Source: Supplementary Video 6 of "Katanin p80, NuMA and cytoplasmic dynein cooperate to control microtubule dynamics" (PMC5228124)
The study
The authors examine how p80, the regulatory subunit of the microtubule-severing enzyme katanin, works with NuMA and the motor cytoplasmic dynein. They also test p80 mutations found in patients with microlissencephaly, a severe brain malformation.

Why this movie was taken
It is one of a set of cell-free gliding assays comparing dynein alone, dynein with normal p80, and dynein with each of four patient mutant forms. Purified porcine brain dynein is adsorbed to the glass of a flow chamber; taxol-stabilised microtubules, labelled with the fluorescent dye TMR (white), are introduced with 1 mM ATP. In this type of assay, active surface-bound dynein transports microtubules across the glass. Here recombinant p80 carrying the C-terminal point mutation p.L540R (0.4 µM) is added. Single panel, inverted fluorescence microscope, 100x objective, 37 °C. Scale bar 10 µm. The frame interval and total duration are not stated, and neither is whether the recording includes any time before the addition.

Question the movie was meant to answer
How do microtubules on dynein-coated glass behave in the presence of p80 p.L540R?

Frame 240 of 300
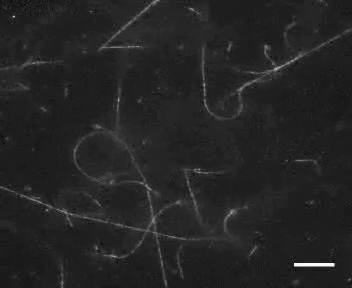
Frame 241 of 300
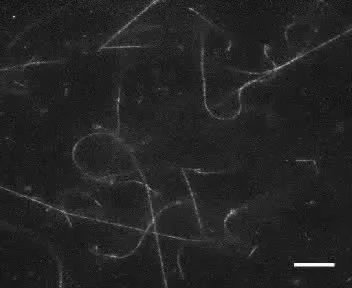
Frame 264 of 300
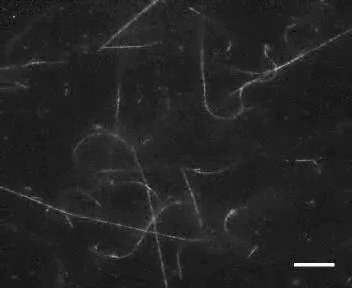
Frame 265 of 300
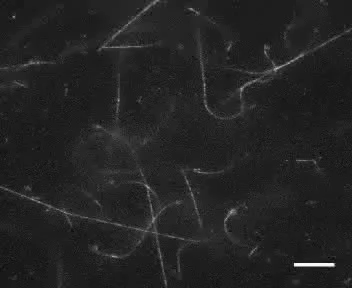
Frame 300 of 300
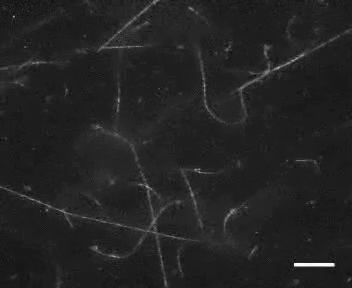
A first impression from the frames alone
A bend held for about 290 frames slips within a few frames, with filament sliding lengthwise into the hairpin. Seen: at frame 291 the hairpin keeps its old shape. By frame 300 its base is lower, its right arm slants outward, the bowed overlap is nearly straight and the hook's foot lies closer to the hairpin. The left arm holds. My notes put the change at about frames 294-300, with roughly 2.5 µm entering the loop. This is the largest lengthwise movement in a field where dynein is otherwise braked. Inference: one contact failed and released stored bending force, or a few dyneins regained stepping. The apparent image refreshes fall about every 24 frames (49, 73, 97 ... 265), so the next would be near 289; the slip comes after it and is unlikely to be one.

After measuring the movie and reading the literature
A stalled microtubule suddenly slips into its loop
In the one movie of mutant p80 L540R, where dynein is nearly stalled, one bent microtubule that had kept its loop for almost the whole recording slid about 2-3.5 micrometres lengthwise into that loop in the last seven frames; the cause was not tested, and a failed attachment is only the likeliest explanation.

The cause of this slip cannot be decided from the movie: the recording stops mid-event, the frame interval is not given, and there is no ATP-free or polarity-marked control. What follows separates the event, which is seen, from its cause, which is not tested.

Dynein on the glass normally carries microtubules along; with p80 L540R added, the field is nearly stalled. In the upper right a microtubule is bent into a hairpin whose right arm runs under a straight diagonal microtubule to a small hook. The first reader reported that the hairpin, after about 290 frames, suddenly took in filament.

That is correct for this one event. The traced hairpin length stays within 0.41 µm of its median through frame 290, then climbs from frame 294 to +3.6 µm at frame 300, while hook and overlap shorten by 1.55 µm. The hook foot moves along the diagonal toward the hairpin and the bow straightens. The left arm and diagonal do not move: speckle shifts stay below 0.1 µm, and the method recovers a synthetic 1.5 µm shift. The image refresh precedes onset, and Fig. 1d's 50 s panel shows the slipped shape. Drift, focus and compression are excluded.

Several measurements go against the simple story. Hook and overlap were not quiet before: a larger rearrangement occurred there at about frames 73-140. Speed does not decay, as elastic release would predict. Loop gain exceeds hook loss by 2.1 µm, so part of the source is unseen or tracing error. Movie 6's figure panels do not fit one frame rate, so the impression that the slip outruns the paper's 1.0 µm/s free gliding is tentative.

I still put failure of one contact at the foot first (55%), because onset is abrupt and the filament follows its relaxation path, with resumed dynein stepping at 32%.

None of three other assay movies gave a comparable event on a coarse check: dynein alone glides continuously, wild-type p80 is almost static, and S535L shows loose segments swinging. One event in one L540R movie cannot be assigned to the mutation.

The paper reports and plots only suppressed gliding and prints the before and after shapes without comment. Pinning, bending and release are known, in cells with dynein (PMC4790857) and on kinesin surfaces (PMC9719553). What is left as new is the setting: one slip on a dynein surface held by mutant p80. It is real but ordinary.

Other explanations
1. Brief return of dynein stepping on this strand (about 32%). For: steady or slightly rising speed, lengthwise direction. Against: speed possibly above free gliding, but the frame interval is unknown; not excluded.
2. Solution flow or thermal swinging of a loose segment (about 10%). For: many out-of-focus segments swing in this field and in S535L, and an earlier large rearrangement occurred at this junction. Against: loop contour stayed within 0.41 µm for 290 frames, then moved more than 20 sd one way.
3. Focus or stage shift (under 1%). Against: left arm, diagonal and V do not move.
4. Compression artefact (under 1%). Against: change is progressive, starts after the refresh, and Fig. 1d's 50 s panel shows the same slipped shape.
5. Breakage or severing (about 2%). No new gap or end was seen; the listed additions do not include the p60 severing subunit. Breakage was not tested by a dedicated measurement.

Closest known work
Nearest: PMC4790857 (opened by passages): in cells, dynein bends microtubules against transient pinning points, and their release lets bends relax. Same: pin, bend, release. Different: living cells, no p80 or arrested motor.
PMC9719553 (opened by passages): kinesin gliding assay; pinned taxol microtubules buckle, then detach from the motors and straighten ('fishtailing'). Same: release of a bent, pinned filament on a motor surface. Different: active kinesin.
PMC11483626 (opened by passages): clamped microtubules loop and oscillate on dynein. Same: loops on a dynein surface. Different: clamped, active.
PMC4359366 (abstract only): Lis1 keeps dynein bound while blocking its cycle; an analogue for p80's arrest.
Left as new: only the setting, one such slip on a dynein surface arrested by p80 L540R.

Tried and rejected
Rejected: codec refresh; drift or focus; diagonal or left arm feeding the loop, speckles stationary.
Came out against the reading or failed: exact conservation between hook and loop, since the sum rises 2.1 µm; decaying speed, not seen; a single frame rate, since Movie 6's 25 s panel looks most like frames 180-194 and its 50 s panel like frame 300; repeat in other movies, 0 of 3.
Not runnable: elastic versus motor speed law (seven frames, event cut off), ATP removal, polarity.

